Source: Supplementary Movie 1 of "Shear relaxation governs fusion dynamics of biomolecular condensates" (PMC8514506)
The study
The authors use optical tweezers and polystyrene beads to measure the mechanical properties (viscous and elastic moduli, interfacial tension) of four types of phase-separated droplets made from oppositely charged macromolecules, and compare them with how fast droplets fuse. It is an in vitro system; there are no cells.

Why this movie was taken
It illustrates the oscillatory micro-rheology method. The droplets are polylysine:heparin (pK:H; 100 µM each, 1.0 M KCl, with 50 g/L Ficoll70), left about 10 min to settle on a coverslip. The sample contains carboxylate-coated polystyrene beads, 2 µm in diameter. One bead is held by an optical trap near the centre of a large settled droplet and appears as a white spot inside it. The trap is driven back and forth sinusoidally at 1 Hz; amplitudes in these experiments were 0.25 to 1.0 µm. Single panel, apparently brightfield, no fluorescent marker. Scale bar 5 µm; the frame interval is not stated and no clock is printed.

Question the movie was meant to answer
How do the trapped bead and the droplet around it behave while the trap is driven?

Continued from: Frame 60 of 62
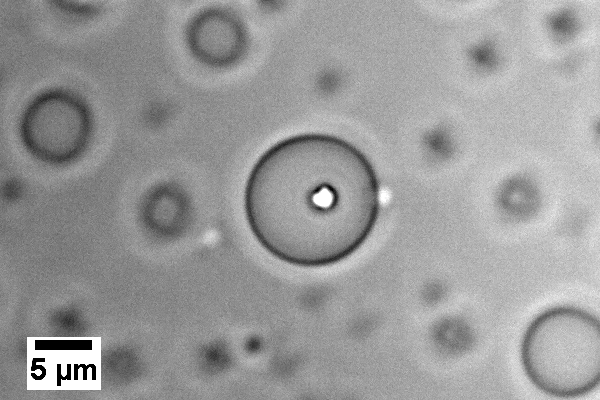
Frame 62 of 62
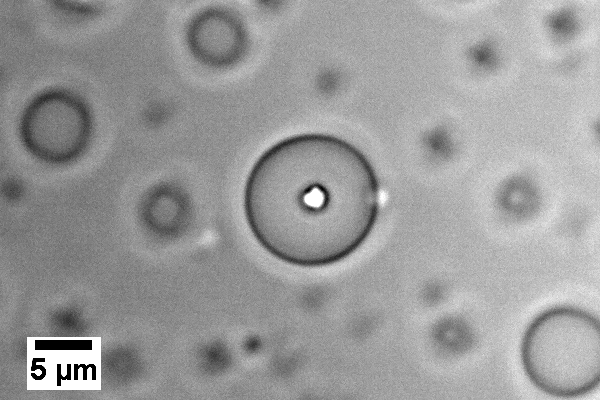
The polylysine:heparin liquid is being sheared near its peak rate again, and it still flows around the bead after about four cycles. The bead's steps grow from roughly 0.35 to 0.4 µm, carrying it from about 0.95 µm to 0.2 µm short of the droplet's centre, past the stroke midpoint. It was within a few hundredths of a micrometre of this place one cycle earlier, so the chains show no visible aging, though modest changes would be hidden by the trap. Viscous and elastic resistance still cannot be measured separately without the bead's lag behind the trap.

The droplet stays round and creeps about 0.04 µm outward, to the same end of its swing as in earlier cycles. Its rocking, about 0.16 µm end to end and leading the bead by nearly a fifth of a cycle, has not visibly grown or faded, so neither the drag on the droplet nor its hold on the coverslip seems to have changed.

The rim particle, possibly a free polystyrene bead, moves about 0.15 µm toward the droplet and overlaps an edge that looks interrupted there. Its carboxylates could stick to polylysine, but overlapping light at a different depth would look similar, so contact is possible and entry isn't shown.

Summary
Polylysine and heparin form dense droplets through reversible charge attraction. At 1.0 M KCl these contacts are probably short-lived, so the chains can rearrange and flow, while interfacial tension keeps the droplet round. Taking the drive as 1 Hz, one cycle of 15 frames sets about 0.067 s per frame, so the movie lasts about 4 s, or four cycles.

The bead moves outward from the start, turns near frame 5 (about 0.3 s), turns back between frames 12 and 13 (about 0.8 s), and repeats this until the end. Its stroke is about 1.95 µm, an amplitude near 1 µm, with an inferred peak speed near 6 µm/s. It slows at each turn and moves fastest mid-stroke. The polymer probably flows around it and refills its path, since no wake, track or cavity appears. The roughly 11 µm droplet stays round but rocks as a whole along the bead's line through about 0.16 µm, at the drive frequency. Neighbouring droplets do not rock, move or merge detectably.

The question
The trapped bead oscillates smoothly along one line, while the droplet around it yields, keeps its round outline and follows only by a small rocking, about 8% of the bead's motion. Frames 12–15, 27–31, 42–45 and 56–60 show turns about 1.3 µm off-centre; frames 3–8, 18–23, 33–37 and 48–53 show the opposite turns, about 0.6 µm past the centre. Frames 16–18, 31–33 and 45–47 show fast strokes between them.

The movie answers the visible behaviour clearly, but the mechanics only partly. It shows no cumulative change, yet a strong trap would enforce the same path in a viscous or moderately elastic material. The rocking gives one clue: it leads the bead's position by about 70° in every cycle, close to in step with bead velocity, which points to mainly viscous coupling at 1 Hz. In other work, peptide–RNA condensates with relaxation times near 60 ms are likewise mainly viscous at longer timescales (PMC8595643). Putting numbers on the moduli needs the trap position and force, and the bead's phase lag.

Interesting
The droplet rocks ahead of the bead. It holds still at one side while the bead is fast, slips back as the bead slows, and swings across around each turn. I am confident of the motion, because all sides of the rim shift as one body and the neighbours stay put. Viscous drag on a droplet anchored to the coverslip is the likely cause: a purely elastic link should not lead, and a direct trap pull should keep step with the trap, which the bead nearly follows. The missing 20° could come from polymer elasticity or from slow yielding of the anchor. Varying frequency, with an empty-trap control, would separate these.

The trapped bead's dark rim is slightly fainter on return strokes than on outward ones, also closer to in step with velocity than with position. Drag may push the bead a little off the trap's focus, changing its height; confidence is low. Recording bead height and trap force together would test this.

A particle, possibly a free bead, lingers at the rim throughout and ends overlapping it, whereas the trapped bead sits fully inside. Carboxylate–polylysine adhesion with slow or blocked engulfment is possible, but confidence is low because depth overlap could look alike. Confocal imaging, longer recording and beads of different surface charge would test this.

The polymer shows no visible memory along a path crossed about eight times. Contacts may re-form within one cycle; I am fairly sure of the repeatability, much less of the mechanism. Comparing force and phase lag cycle by cycle, at several frequencies, amplitudes and salt concentrations, would reveal hidden softening or aging.

